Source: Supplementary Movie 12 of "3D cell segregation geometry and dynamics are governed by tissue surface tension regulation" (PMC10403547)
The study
The authors put suspensions of vertebrate cells, including zebrafish germ layer progenitors, into non-adherent wells, alone or as mixtures of two types, and test what actomyosin contractility does in how the cells aggregate and sort.

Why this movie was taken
It compares one cell type with and without altered Rho kinase (ROCK), an activator of non-muscle myosin 2. Ectoderm cells come from zebrafish embryos induced with lefty1 mRNA and dissociated at sphere stage. Left panel: ectoderm-ctrl, without caROCK. Right panel: ectoderm-caROCK, from embryos also injected with mRNA for a constitutively active ROCK. Each panel shows one agarose microwell (800 µm wide) holding a suspension of a single cell type, about equal cell numbers in both. Phase contrast, so no colour marker is shown. The printed clock runs from 0 h to 12 h; the methods give 10 min between images. Scale bar 100 µm.

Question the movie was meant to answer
How do the size, outline and surface of the cell group change over time in each panel, and do the two panels differ?

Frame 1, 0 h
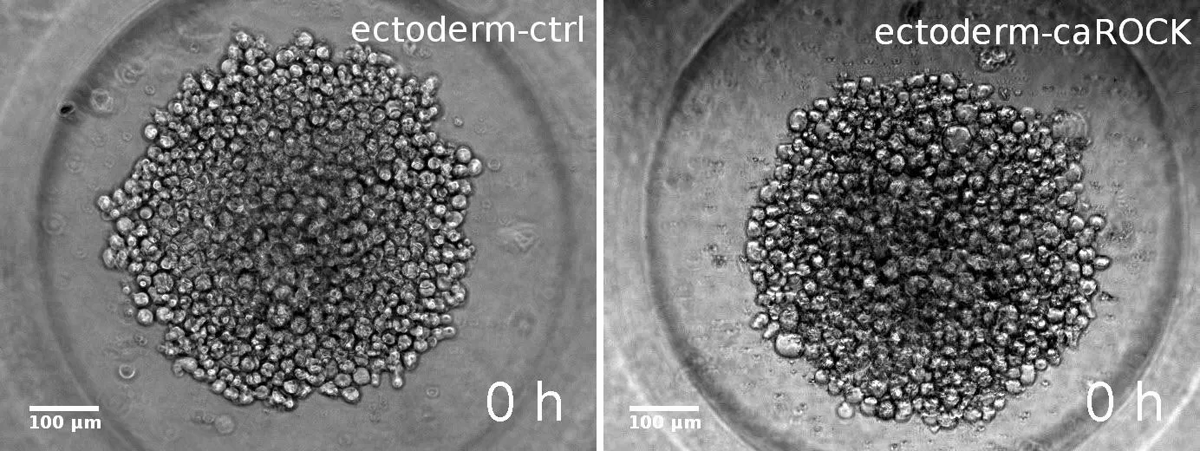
These are zebrafish ectoderm progenitors, kept from a mesendoderm fate by Lefty1 blocking Nodal signalling, then separated and settled in agarose wells. They cannot adhere to the agarose, so the main thing they can grip is each other. In other work on these progenitors, cadherins, chiefly E-cadherin, couple neighbours, while actomyosin tension in the cortex governs how far contacts spread (reviewed in PMC3722483): contacts widen when tension along them falls below tension at the surface facing the medium. Added over a whole aggregate, that difference acts like a surface tension, pulling the group together and smoothing its edge. ROCK raises myosin 2 activity by promoting phosphorylation of its light chain. Constitutively active ROCK could therefore strengthen compaction, or hinder it if tension also rises at the contacts or the cells become too stiff or blebby to spread against one another.

At 0 h both groups are loose heaps. The control, with more stragglers around it, spreads to about 545 µm and the caROCK group to about 515 µm, so the control has slightly more distance to gather in. Individual round cells remain distinct, with a bumpy margin and little sign of flattened contacts even in the caROCK close-up. The darker centres probably reflect deeper piling of cells in the well rather than compaction. The caROCK group includes some conspicuously large cells, possibly earlier blastomeres or cells that failed division.

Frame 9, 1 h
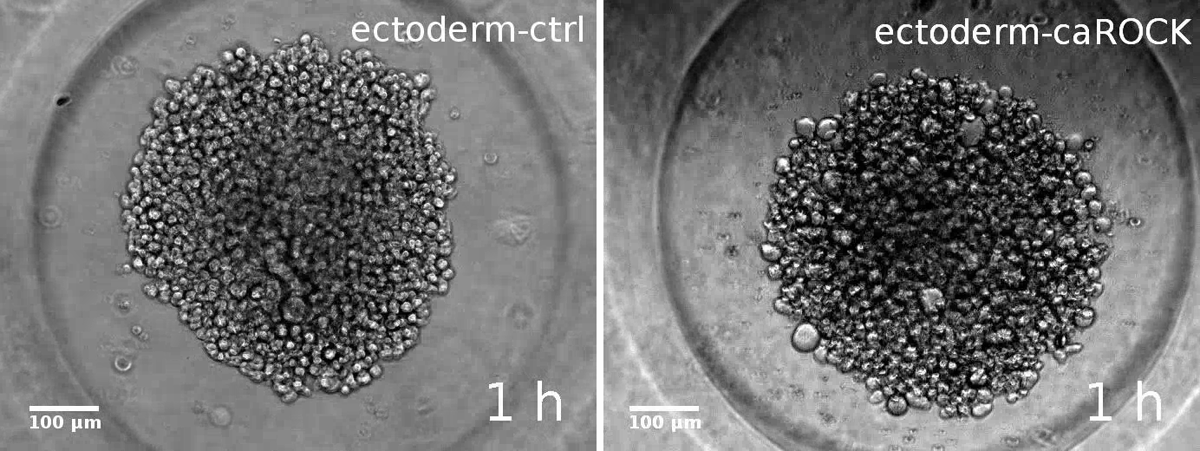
Both groups begin pulling together, and the control does so faster. Control ectoderm narrows from roughly 540 to 480 µm across, with less change along its length, while caROCK ectoderm loses only about 5%. New contacts probably draw neighbours closer, but cells sliding down the well could add to this early narrowing, and the control's scattered rim had further to come in. In the control, outlying cells are gathered into a more even rim, and late in the hour a sinuous crease opens in the heap. The cells probably now cohere enough for the layer to pull as a sheet and buckle, rather than settle as loose grains.

caROCK cells also crowd together, yet many at the rim stay round and bulging, as expected if high cortical tension resists spreading contacts. Control cells look clearly smaller than at the start, their grain about a sixth finer at the rim, consistent with continuing divisions; caROCK cells change much less, so they may be dividing less or completing fewer divisions. The large caROCK cell at the margin elongates, rounds, briefly looks two-lobed, then is a single sphere again. It may be contracting or failing cytokinesis, but the frames cannot settle which.

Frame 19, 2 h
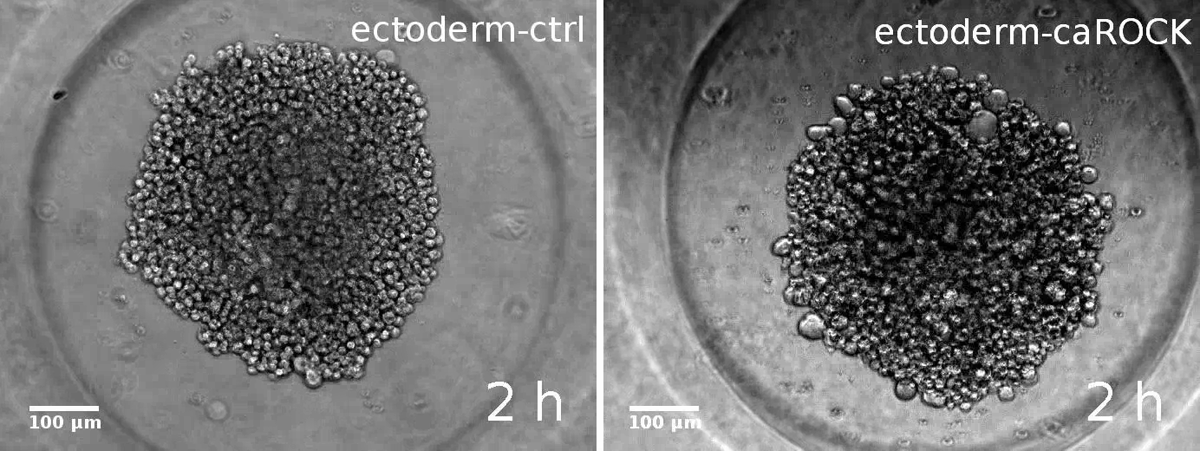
Both groups are past their early gathering, and compaction is now slow in each. Control ectoderm loses roughly another 3–5% in each direction, to about 460 by 495 µm, and caROCK ectoderm shrinks about as much, 3–4% in mean diameter. The control's early advantage in speed has therefore gone, which fits its being partly the collection of scattered outliers. The control's crease closes within about half an hour, so its cells can still rearrange and re-contact across a gap. That weakens my earlier idea of a buckling sheet; a temporary opening in the heap fits as well. Its outline becomes angular rather than round, so aggregate surface tension has not yet overcome the resistance to rearrangement.

The caROCK cells stay cohesive, but large rounded cells still protrude from the rim. The big marginal cell repeatedly turns angular or elongated and rounds up again without spreading into the group, probably because a strongly contractile cortex keeps limiting its contacts. A large, bumpy body inside the mass blurs, stands out again and blurs once more by 2 h, so shifting in depth or changing shape fits better than a single division or loss. Higher contractility is not speeding compaction so far.

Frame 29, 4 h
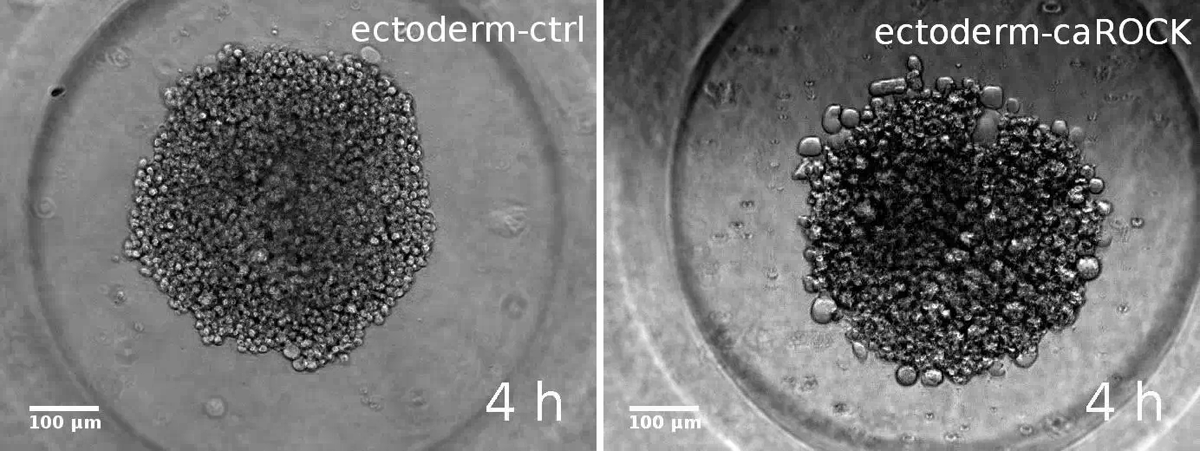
Both ectoderm groups speed up again after their slow phase, and caROCK now compacts somewhat faster than the control, so higher contractility does not prevent gathering. The caROCK main mass shrinks about 7–8%, with much of the loss late in the interval. Control ectoderm loses 5–6%, to about 445 by 475 µm, and keeps a cobbled rim of small, distinct cells around a slightly rounder outline. The control's grain is now roughly a third finer than at the start, as continuing divisions would produce, while caROCK grain is about as coarse as it began. Overactive ROCK may therefore be blocking or reversing divisions, although no division is resolved here.

In caROCK, small rim cells become harder to tell apart as the mass tightens, suggesting that free-surface tension exceeds contact tension enough to pull neighbours together, although thickening would also blur them. The large, smooth cells do not join in. They stay outside as the mass retracts, and by 4 h some near the upper margin are blocky or rod-shaped. Strong cortical contraction could produce such shapes, as it does the stable-bleb forms of other zebrafish progenitors (PMC4328143), though those are pear-shaped; weak adhesion or failed division could help exclude them. The caROCK edge therefore remains rough despite faster compaction.

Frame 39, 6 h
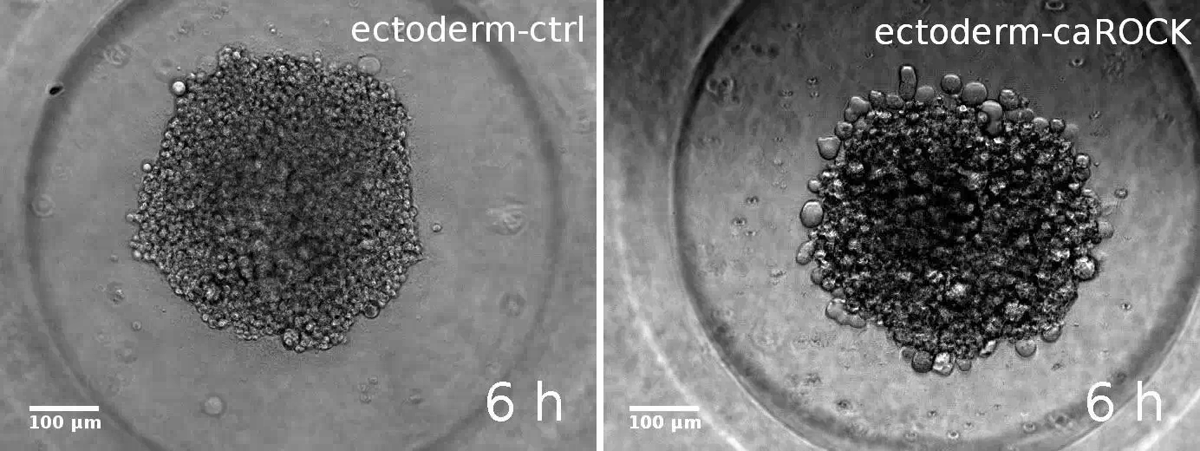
Both ectoderm groups keep compacting, the control slightly more than caROCK, and both slow toward the end of the interval. A shared rhythm of faster and slower shrinkage suggests that the pace is set by something common to both, perhaps rearrangement or the well, more than by ROCK activity. The control loses roughly 5–7% in each direction, to about 415 by 430 µm, and its rim cells become flatter and harder to tell apart, as expected if contacts are widening. Yet its outline keeps nearly straight flanks and corners, so the cells still rearrange too slowly to round the group.

The caROCK group loses about 5% in mean diameter, mostly along its length, with retraction most obvious at its upper edge. It remains coarse-grained, with rounded cells standing out individually. Large, smooth cells now line much of its margin, repeatedly changing shape without spreading inward. They are probably being left outside or squeezed out because excess cortical tension limits their contacts, though failed division or damage could also explain them. The big marginal cell becomes angular, rounds up, stretches outward into a waisted body, then looks two-lobed by 6 h; a contracting cell or an attempted division would fit, and a smooth neighbour pressed against it could add to the shape.

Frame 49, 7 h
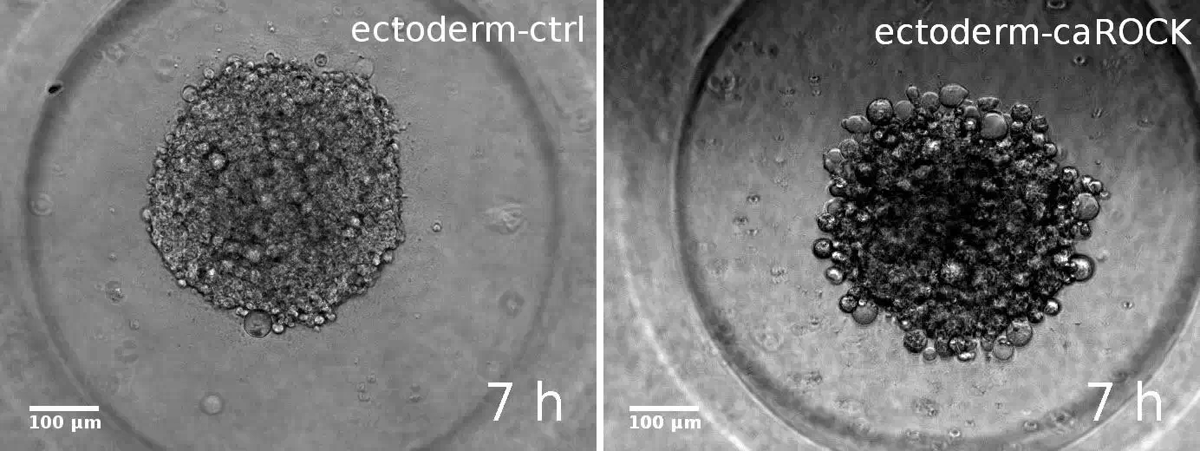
Control ectoderm speeds up its compaction and its outline smooths, so tension at its free surface is now overcoming the resistance to rearrangement that kept it angular at 6 h. It loses 8–10% in each direction, to roughly 370 by 395 µm, about a third more than in the previous interval; its corners retract and small cells blend into a finer, more continuous surface, as expected if contacts are widening. Signs of damage appear at the same time. A clear blister about 40 µm wide, with dark granules lying at its bottom, swells from the lower edge within ten minutes, and fine specks collect in the medium beneath the group. Some surface cells are therefore probably blebbing or dying as the mass tightens.

The caROCK core also tightens, by slightly less. Rounded cells still surround it as loosely attached beads, and many now look granular. A short chain of them hangs out from the lower edge and is back at the margin within about half an hour, so they are held weakly but not lost. The rod-shaped cell at the upper edge is lost late in the interval, probably by rounding up, and few elongated cells remain. The big marginal cell returns to one sphere, so its two-lobed form was probably not division. Higher contractility still pulls the core inward without smoothing its surface.

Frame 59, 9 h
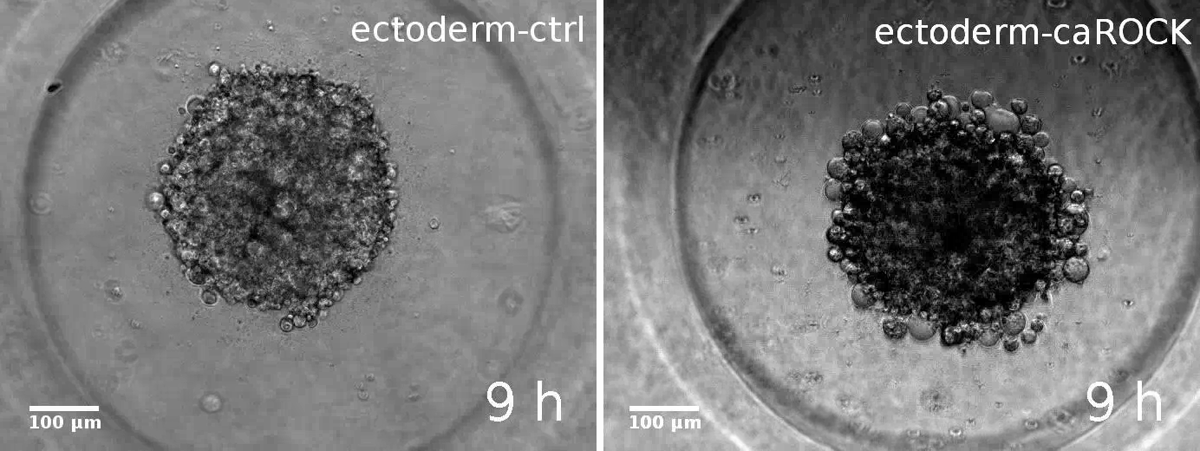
Both ectoderm groups keep tightening, but separation into a compact core and a loose rim is now clearest in caROCK. Its core narrows about 10%, to roughly 300 µm, becoming rounder and denser, while spherical cells form a beaded collar around it. A conspicuous rounded cell on the mass fades from view late on, perhaps buried or broken up. Core cells thus cohere well enough to compact, whereas rim cells probably make contacts too small to be drawn in. At the upper rim, a large cell flattens against neighbours, rounds up, then flattens again, as a deformable but contractile cell would.

Control ectoderm loses about 10% in width and slightly less in length, to roughly 335 by 360 µm, and its centre darkens as it probably thickens. Its fine-grained surface does not last: rim cells bulge individually, particularly late, though a focus shift may exaggerate this. Rounding or shedding of stressed cells could explain it; the large blister at the lower edge loses its place there, probably slipping largely beneath the mass, and fine debris keeps gathering around the group. A rough surface is therefore not unique to caROCK, only earlier and coarser there.

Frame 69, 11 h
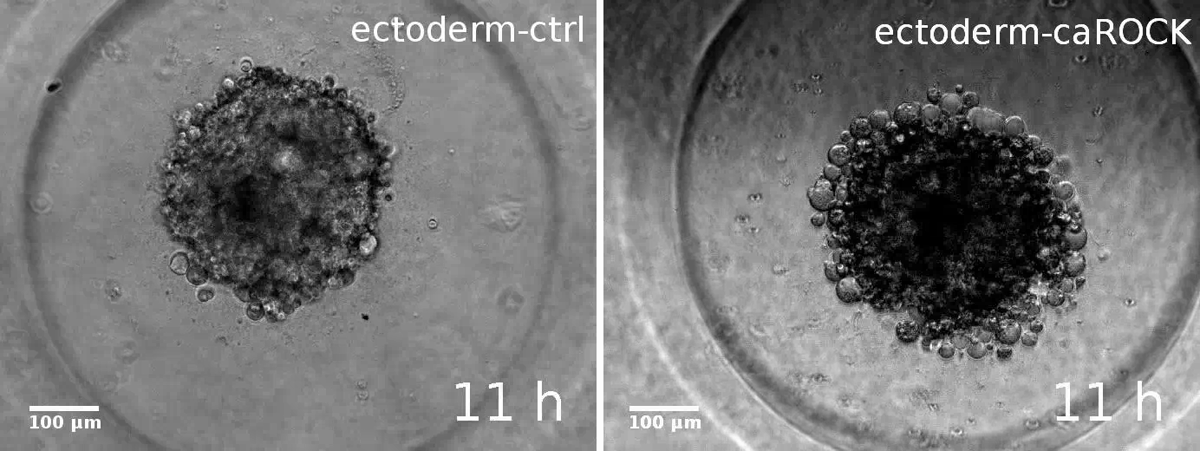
Compaction ends in both groups at about 10 h, and their surfaces then loosen instead of smoothing. Control ectoderm narrows only about 4% before it stops, and its length barely changes because rounded cells bulge from the upper and lower ends. Its rim becomes scalloped, with clear, spherical cells standing out at the lower edge. Surface tension may now be balanced by resistance to further packing, while some surface cells lose contact or swell under stress. Two broad, pale patches, each wider than a typical cell, become distinct inside the control early in the interval; one persists while the one nearer the margin fades, and a dark area spreads beside them. They could be raised cell groups or fluid pockets, so the mass is becoming uneven, but phase contrast cannot separate these.

The caROCK core hardly changes in width, yet after about 10 h its collar of beads widens, so the whole group grows about 4–5% across its width and length and becomes slightly oval. A lumpy body about 40 µm wide bulges from the collar within ten minutes at the end. Rim cells look larger and clearer, suggesting swelling or continued exclusion rather than inward recruitment. Higher contractility thus still accompanies a compact core inside a coarse collar, although late cell damage could contribute to the beading.

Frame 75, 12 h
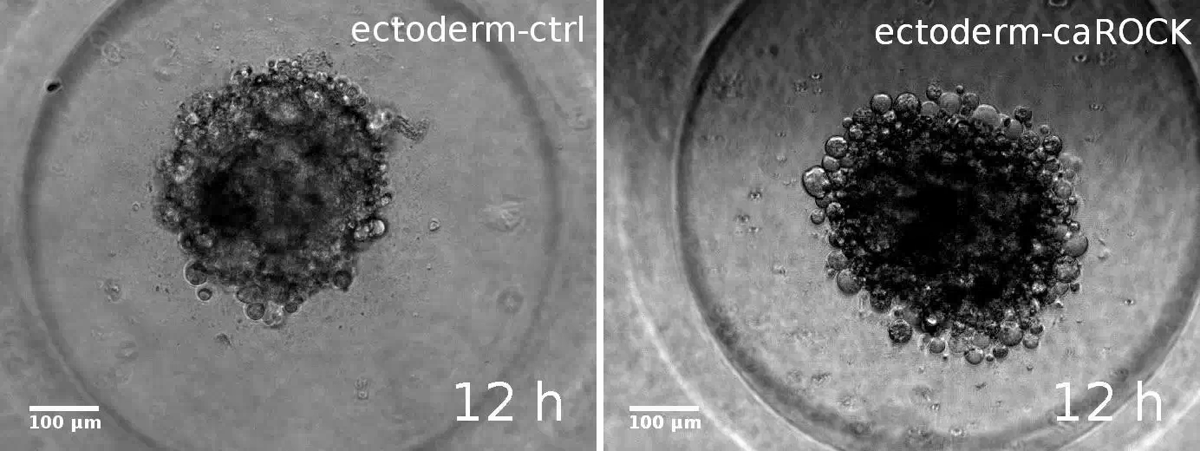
Both groups have stopped compacting, so neither ectoderm population rounds into a smooth sphere by 12 h. Control ectoderm stays about 330 µm wide and lengthens slightly as cells loosen at its ends. Dome-shaped cells or blisters now stand out across its surface, and a grainy strand hangs from its upper shoulder. The strand is probably debris or matrix from damaged cells, but faint material lay nearby earlier, so it may have drifted in and stuck. Cell damage now looks more likely as a cause of the late roughness.

The caROCK core holds near 300 µm inside its collar, and the whole group, still loosening slightly, spans about 400 µm. A flattened cell at the upper rim rounds up and then flattens again, so some excluded cells remain active; a small, refractile cell at the lower edge may be dying. Higher contractility therefore did not prevent core compaction, but it went with a wider group edged by larger beads. Over-tensed rim cells that cannot widen their contacts would explain this, as would outsized cells from failed divisions or late swelling. The control's outline is by now about as uneven, so roughness alone no longer separates the two.

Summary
Non-adherent ectoderm progenitors gather by gripping one another. In other work, cadherin contacts expand when cortical tension at the medium-facing surface exceeds tension at contacts (PMC3722483), giving the group an effective surface tension. Both populations start as loose heaps 500–550 µm across, the control slightly more spread out. The control gathers faster in the first hour, helped perhaps by settling and by collecting stragglers; after that the two shrink at similar rates and with a similar rhythm, slow near 2 h, faster near 4 h, slower before 6 h and faster again from 6 to 7 h. The control stays angular to 6 h, so its cells cohere but rearrange slowly, then smooths as rim cells blend together. The caROCK group keeps large rounded cells at its edge, and by 9 h has a dense core inside a collar of them, probably because excess cortical tension limits their contacts. Compaction ends at about 10 h in both. Control cells then bulge and blister, and the caROCK collar widens, so neither group becomes a smooth sphere. Cell damage, visible in the control from about 7 h as a large blister and fine debris, probably contributes.

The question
Partly answered. Both groups shrink. By 12 h the control is roughly 335 by 390 µm, while the whole caROCK group is about 400 µm across, around a core of about 300 µm. The control loses more overall, about a third of its mean diameter against a quarter, but much of that difference comes from the first hour and from the caROCK collar re-expanding after 10 h, so caROCK does not block compaction. The clearest difference is the surface: from 6 to 9 h the control is finer-grained and, by 7 h, smoother, whereas caROCK is lined by large rounded cells, which form a collar at 9 and 12 h. This contrast weakens late, when the control's outline becomes about as uneven. One well per condition, viewed from above without markers, cannot establish reproducibility, thickness or tension.

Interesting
Large, smooth cells collect at the caROCK rim, and control grain becomes about a third finer by 4 h while caROCK grain stays near its starting size. Overactive ROCK may impair cytokinesis, or some spheres may be giant blebs without nuclei. I am confident of the size difference, unsure of its cause. Labelled nuclei and membranes would separate these, and tracking would show whether cells are expelled or never incorporated.

Some caROCK rim cells elongate or flatten, then round up repeatedly. This could be cyclic cortical contraction, related to the Rho/ROCK-dependent stable-bleb behaviour of zebrafish progenitors (PMC4328143); passive squeezing is possible. I am moderately sure the cycling is real. Imaging myosin and F-actin, then adding a ROCK or myosin inhibitor, would test it.

Control ectoderm roughens after about 9 h and shows broad, pale interior patches from 9–10 h, one fading by 11 h. Death, changed adhesion or fluid-filled cavities could be involved; I am sure of the roughening but not its cause. Viability dye, E-cadherin imaging and fluorescent dextran with optical sections would distinguish them.

